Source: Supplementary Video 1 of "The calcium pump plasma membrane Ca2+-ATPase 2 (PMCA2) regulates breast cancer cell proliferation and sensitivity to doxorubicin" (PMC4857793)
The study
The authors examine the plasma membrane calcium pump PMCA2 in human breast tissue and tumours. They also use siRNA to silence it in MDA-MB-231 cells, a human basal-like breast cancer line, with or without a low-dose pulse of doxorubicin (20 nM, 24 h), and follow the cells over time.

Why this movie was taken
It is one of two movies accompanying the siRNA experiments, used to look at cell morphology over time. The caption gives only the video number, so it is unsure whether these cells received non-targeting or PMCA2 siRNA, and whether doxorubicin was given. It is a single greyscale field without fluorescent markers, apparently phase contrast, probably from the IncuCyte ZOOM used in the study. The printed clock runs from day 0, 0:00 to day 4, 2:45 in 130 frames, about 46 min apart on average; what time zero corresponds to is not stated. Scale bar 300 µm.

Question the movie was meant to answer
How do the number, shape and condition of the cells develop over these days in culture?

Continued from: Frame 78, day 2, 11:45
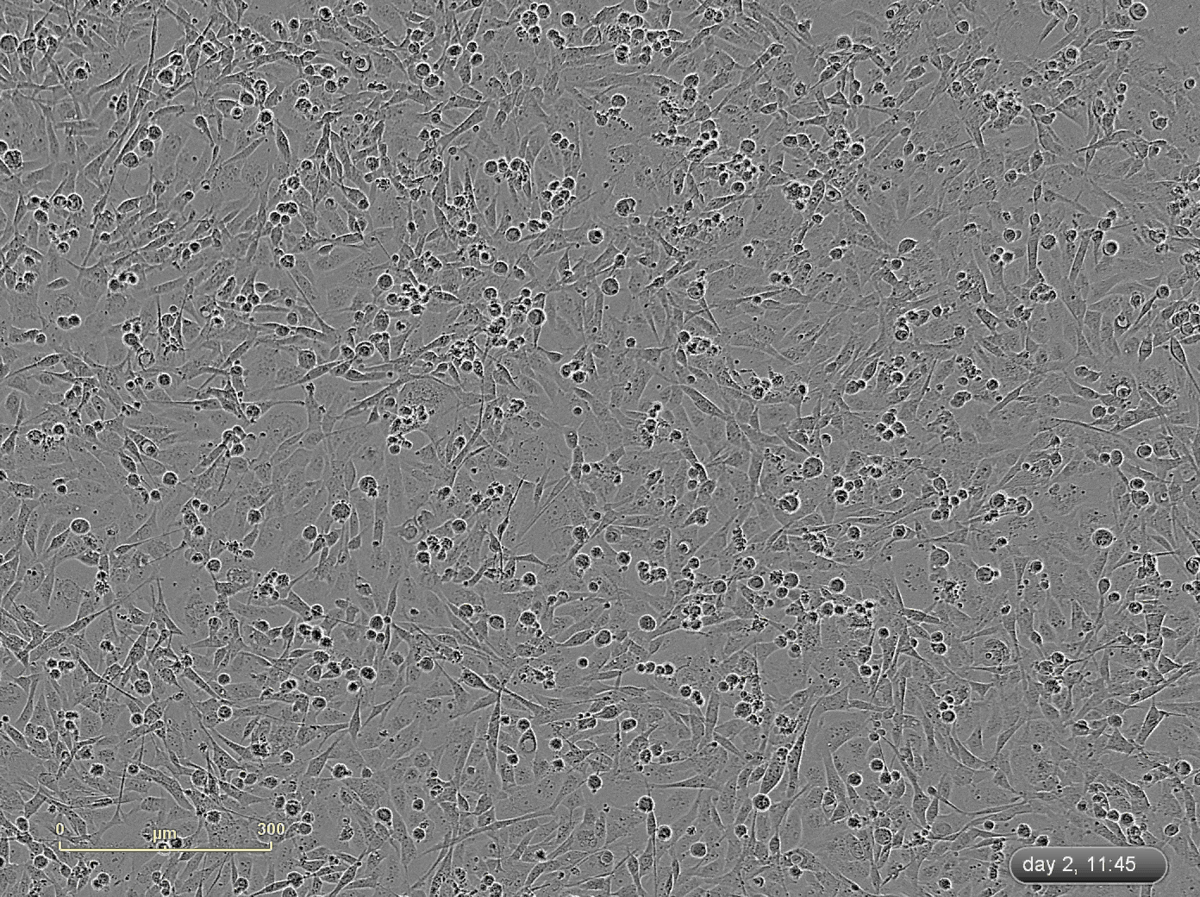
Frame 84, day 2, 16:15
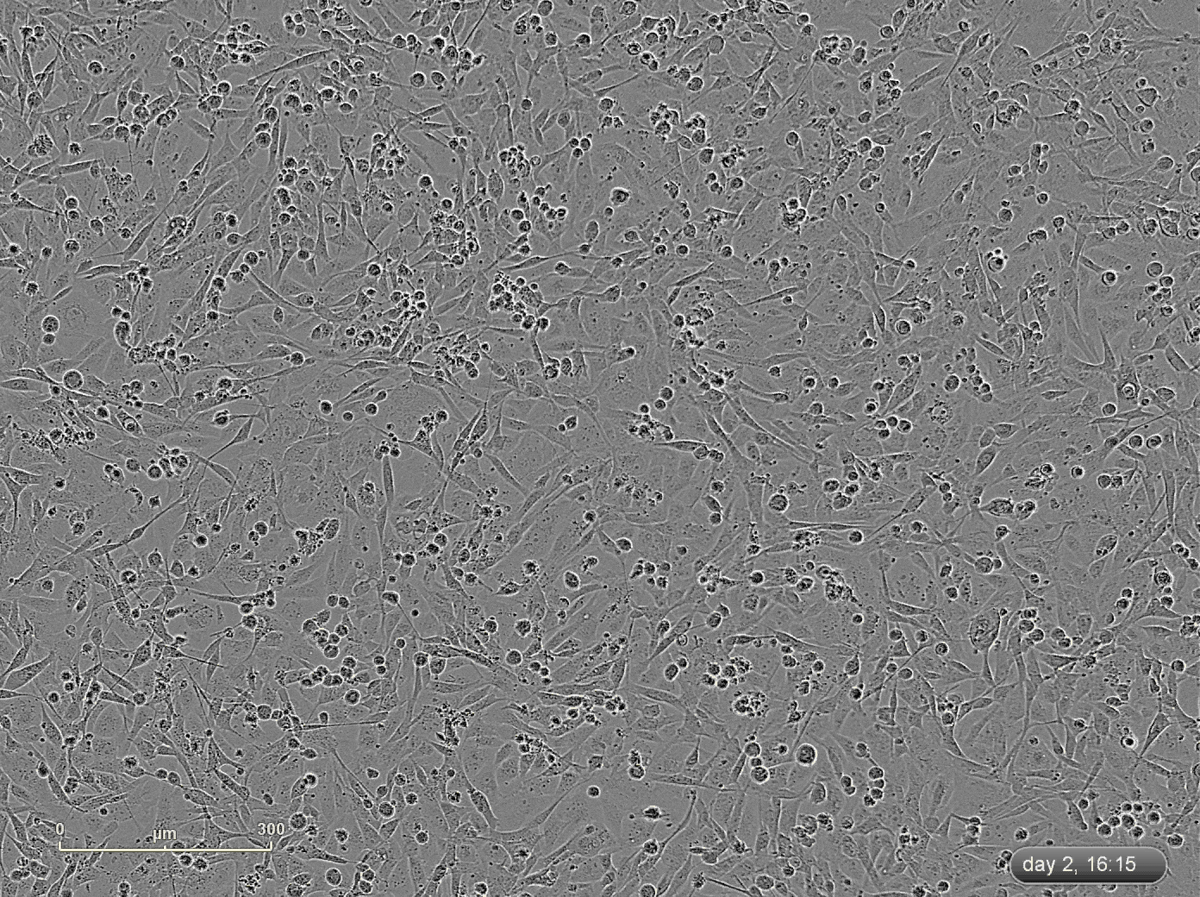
The confluent population is still moving and shedding fragments, and death now shows different stages in neighbouring cells. In the left half, one large rounded cell breaks into a knobbly group by 12:30, again the pattern expected of apoptosis. Just above it, another stays round until about 13:15, turns ragged by 14:00, then becomes a dull, granular oval that remains at 16:15. Losing its refractile edge suggests membrane failure, as in secondary necrosis, though partial respreading of a granule-rich cell is possible.

The long-lasting knobbly cluster nearby is not fixed after all: it thins from about 14:00 and ends as small bodies strung along elongated cells. Motile neighbours probably drag its pieces apart or engulf some of them.

Below, a bunch of mostly smooth rounded cells gathers and lasts at least two hours, again arguing against brief mitosis as the only cause. No lasting holes open, so surviving spindles and thin, spread cells still maintain cover.

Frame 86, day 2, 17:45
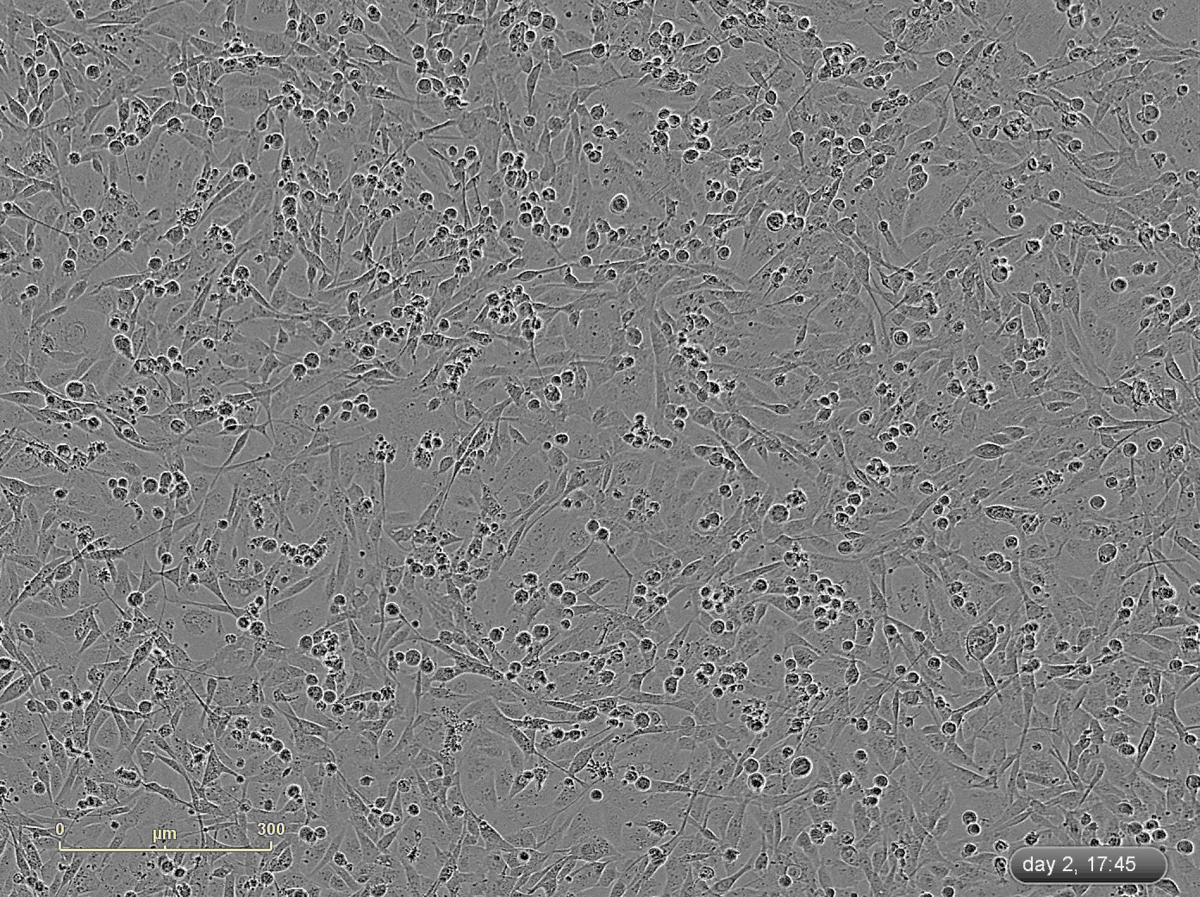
The confluent population is still turning over, and another prolonged rounded bunch now seems to be heading for death. In the left half, the mostly smooth rounded cells noted earlier draw together by 17:00 and form a tight, knobbly group by 17:45. That favours blebbing and apoptotic fragmentation over mitosis, although overlap could exaggerate the knobbliness. Above them, a ragged cluster separates into a short string of small bodies, probably through continued breakdown and tugging by motile neighbours.

Rounding has other outcomes nearby. Two separate rounded cells become three and then a short row of about five, which fits division but could include neighbours rounding up or drifting in. At the left edge, a large rounded cell beside a big flat cell is gone between 17:00 and 17:45, so it probably detached or moved away, while the flat cell stays attached.

Surviving spindles and spread cells still maintain cover, so local deaths have not become collapse.

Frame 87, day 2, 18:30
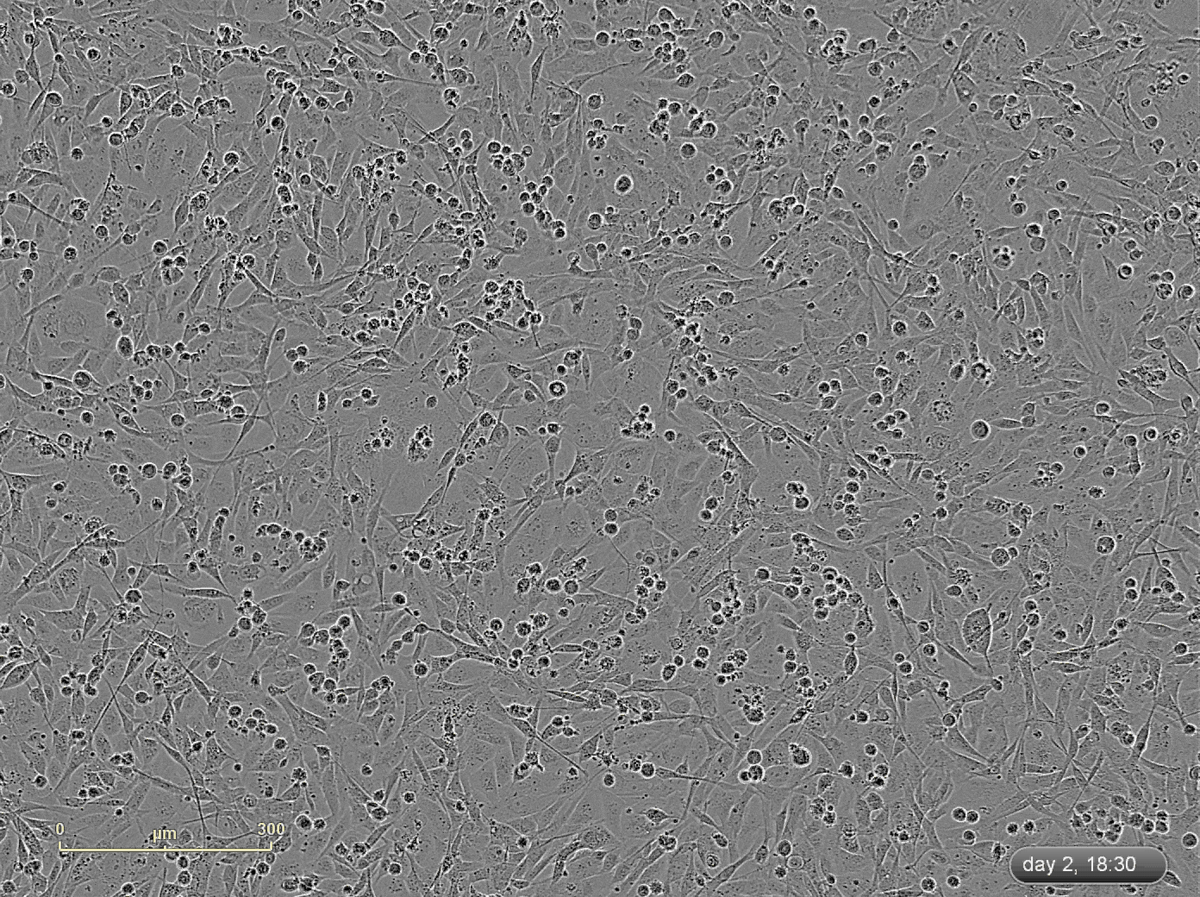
The confluent population keeps turning over, and rounding still does not lead to a single fate. In the left half, the tight, knobbly group that formed by 17:45 has loosened by 18:30 into half a dozen or so smooth rounded cells, so the earlier reading of apoptotic fragmentation was too strong. Overlap in a pile of loosely attached, perhaps still intact cells explains it better. Above it, the right part of the string of small bodies has gathered back into one compact, knobbly clump. Neighbours pulling on the pieces, or cells contracting while still joined, could do this.

In the short row of about five, roughly four bodies remain and one now looks elongated and granular, which could be respreading or blebbing. Two fragment clusters on the smooth patch persist, one more scattered than before, as expected if dead cells break down in place. Spindles and thin, spread cells still keep the layer closed.

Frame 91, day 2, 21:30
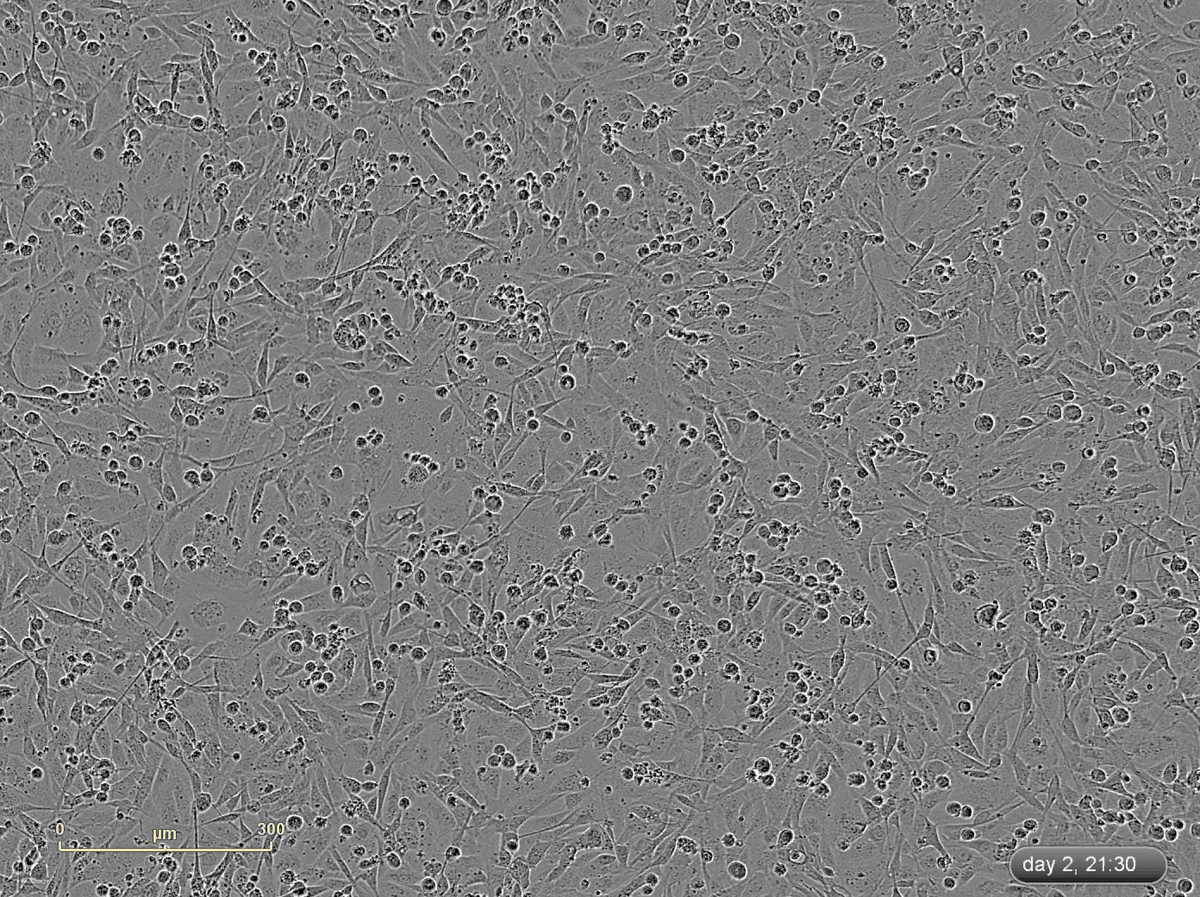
The confluent population keeps moving, and rounded cells are now packing into tight aggregates. In the left half, above the smooth patch, rounded cells are crowded into a knobbly clump by 20:00, sit slightly further apart at 20:45, and by 21:30 form one compact mass with several round bodies inside a shared outline. Apoptotic blebbing is possible, but so is a pile of loosely attached cells being pulled together, or one cell engulfing others. Given how a similar group loosened earlier, death is not certain.

On the smooth patch, the two fragment clusters stay in place but coarsen into fewer, rounder bodies; in one, a granular oval lacks a strong refractile edge. Swelling after membrane failure could explain this, though respreading is possible. At lower right, bodies packed inside one strong outline at 19:15 resolve by 20:00 into a very large rounded cell with two smaller ones pressed against it, and all are still together at 21:30. Cells that have lost adhesion and cling to one another would look like this, as would a large cell dividing unequally.

Two large rounded cells persist throughout, too long for ordinary mitosis. Elsewhere spindles keep rearranging, so motility survives beside this damage.

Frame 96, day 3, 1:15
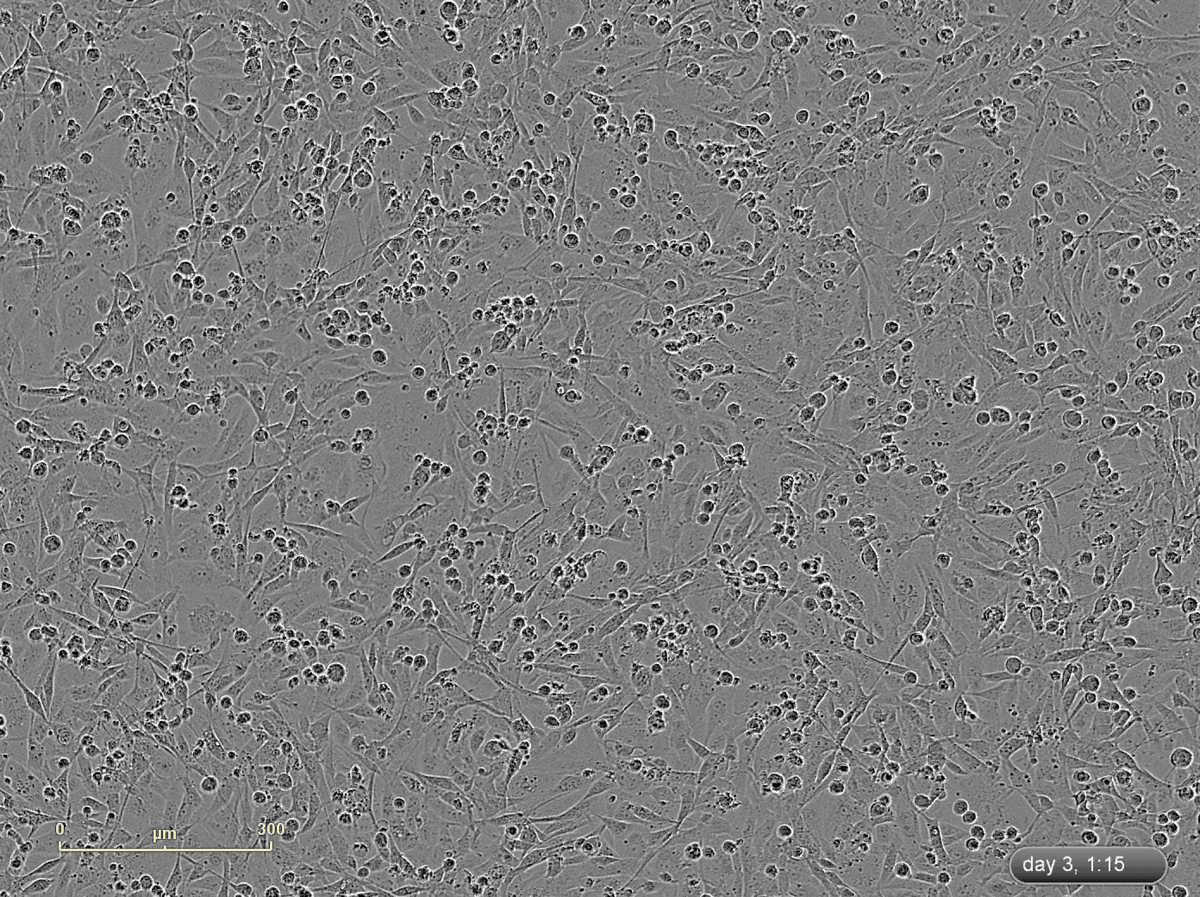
The confluent population keeps turning over, with breakdown gaining a little ground while rounding still has mixed outcomes. At lower right, the tight knot of large rounded cells gives way between 22:15 and 23:00 to a dull cluster of granules and small bodies, and nothing there has respread by 1:15, which favours death over simple loss of adhesion. Lower down among the spindles, a knobbly cluster is conspicuous by 23:45 and then loosens into fine fragments, probably as apoptotic bodies separate and moving neighbours pull them apart.

Between these sites and the closed layer above, rounded cells gather into a column around 23:45 and then partly disperse, so they probably stack loosely rather than fuse. Likewise, the compact mass above the smooth patch has given way to a row of separate rounded cells, making engulfment less likely than I suggested.

A nearby spindle keeps a long, straight process for about two hours and then appears to shorten it, consistent with contractile retraction. Surviving cells remain motile and keep the substrate covered.

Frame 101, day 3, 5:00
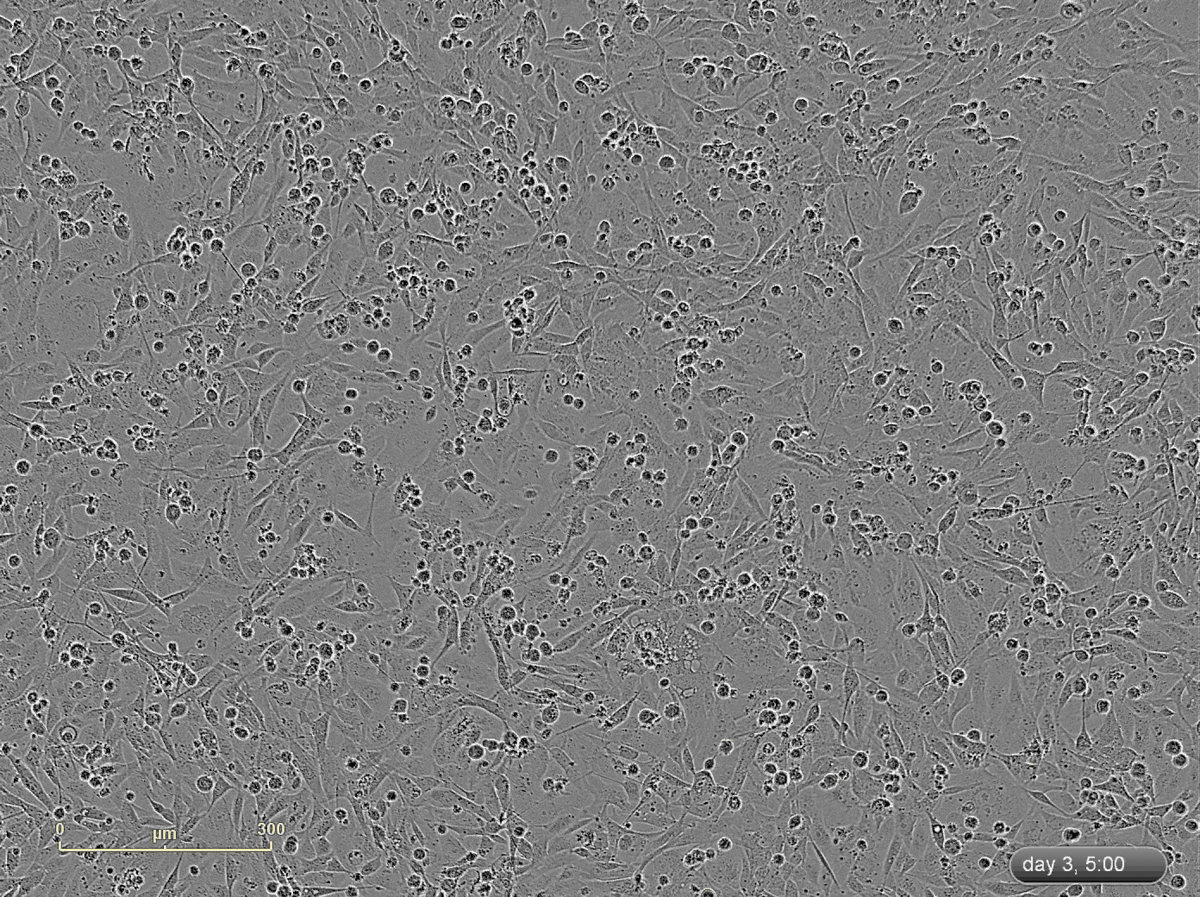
The confluent population is still turning over, but the balance probably tilts a little further toward breakdown as knobbly groups and loose fragments become more common. In the left half, above the smooth patch, about eight separate rounded cells draw together within an hour and are a tight, knobbly clump by 5:00. Similar groups have come apart before, so this could be a loose pile pulled together by neighbours as easily as blebbing. Just beside it, another crowd partly disperses, leaving a granular cluster with smooth rounded cells around it.

Lower in the centre, clustered round bodies give way from about 3:30 to a patch of granules roughly 100 µm wide. Dead cells shedding their contents is the likeliest cause, though a very large spread cell loaded with engulfed debris could look the same.

Spindles keep shifting around these sites without lasting holes opening, so surviving cells remain adherent and motile.

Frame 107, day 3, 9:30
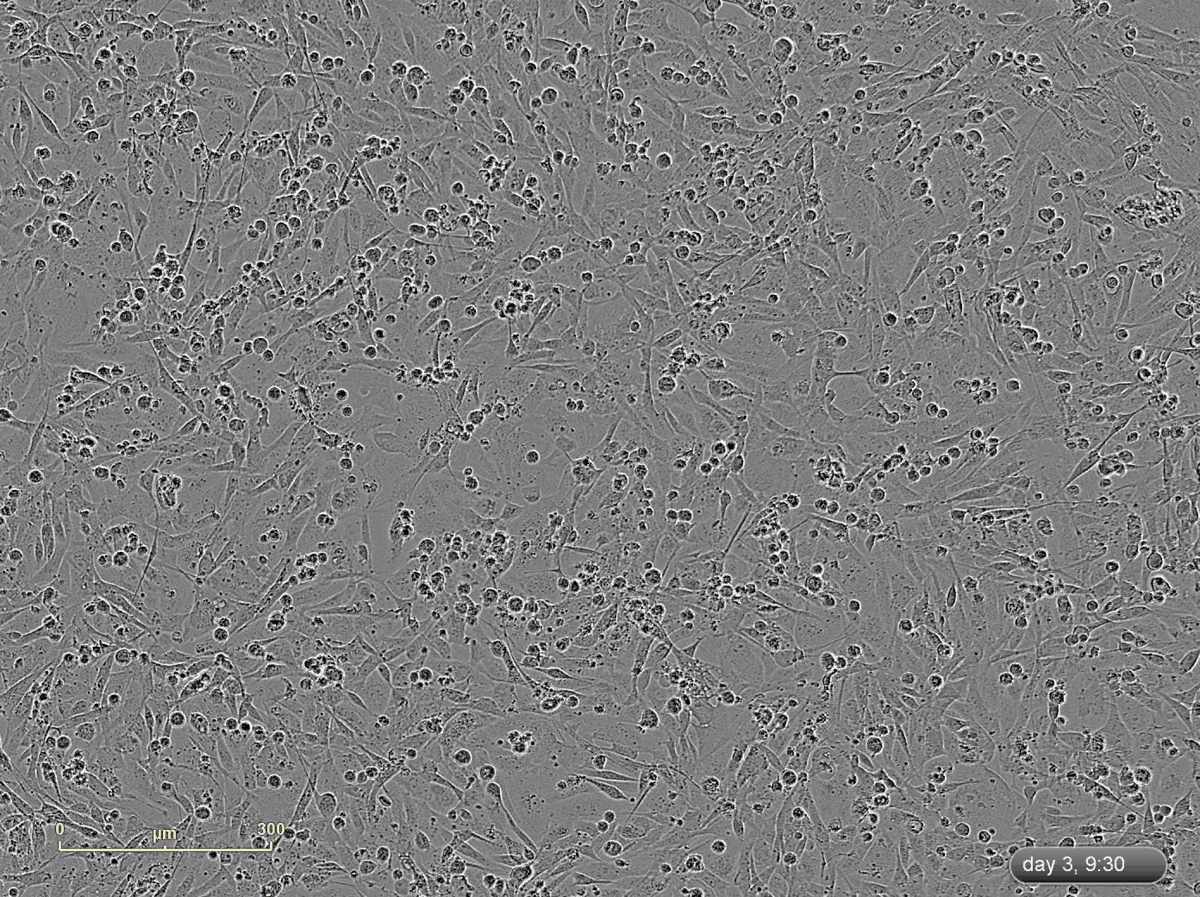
The confluent population keeps turning over, with more cells breaking down while motile survivors still cover the substrate. On the right, near the field edge, a patch of coarse granules about 100 µm across becomes conspicuous only between 8:45 and 9:30. Rupture of a very large cell could spill its contents that fast, but floating debris settling is also possible.

To its lower left, rounded and elongated cells gather into a ragged cluster by 6:30, which then compacts into a knobbly mass that persists for about three hours. This is too long for mitosis and fits dying or loosely piled cells. Another clump farther right ends as several rounded bodies side by side, so gathering still does not dictate one outcome.

The earlier central granular patch is now strung among spindles, making loose debris likelier than one intact, debris-laden cell. The tight clump in the left half stays grouped with bodies visible inside, leaving its fate unsettled.

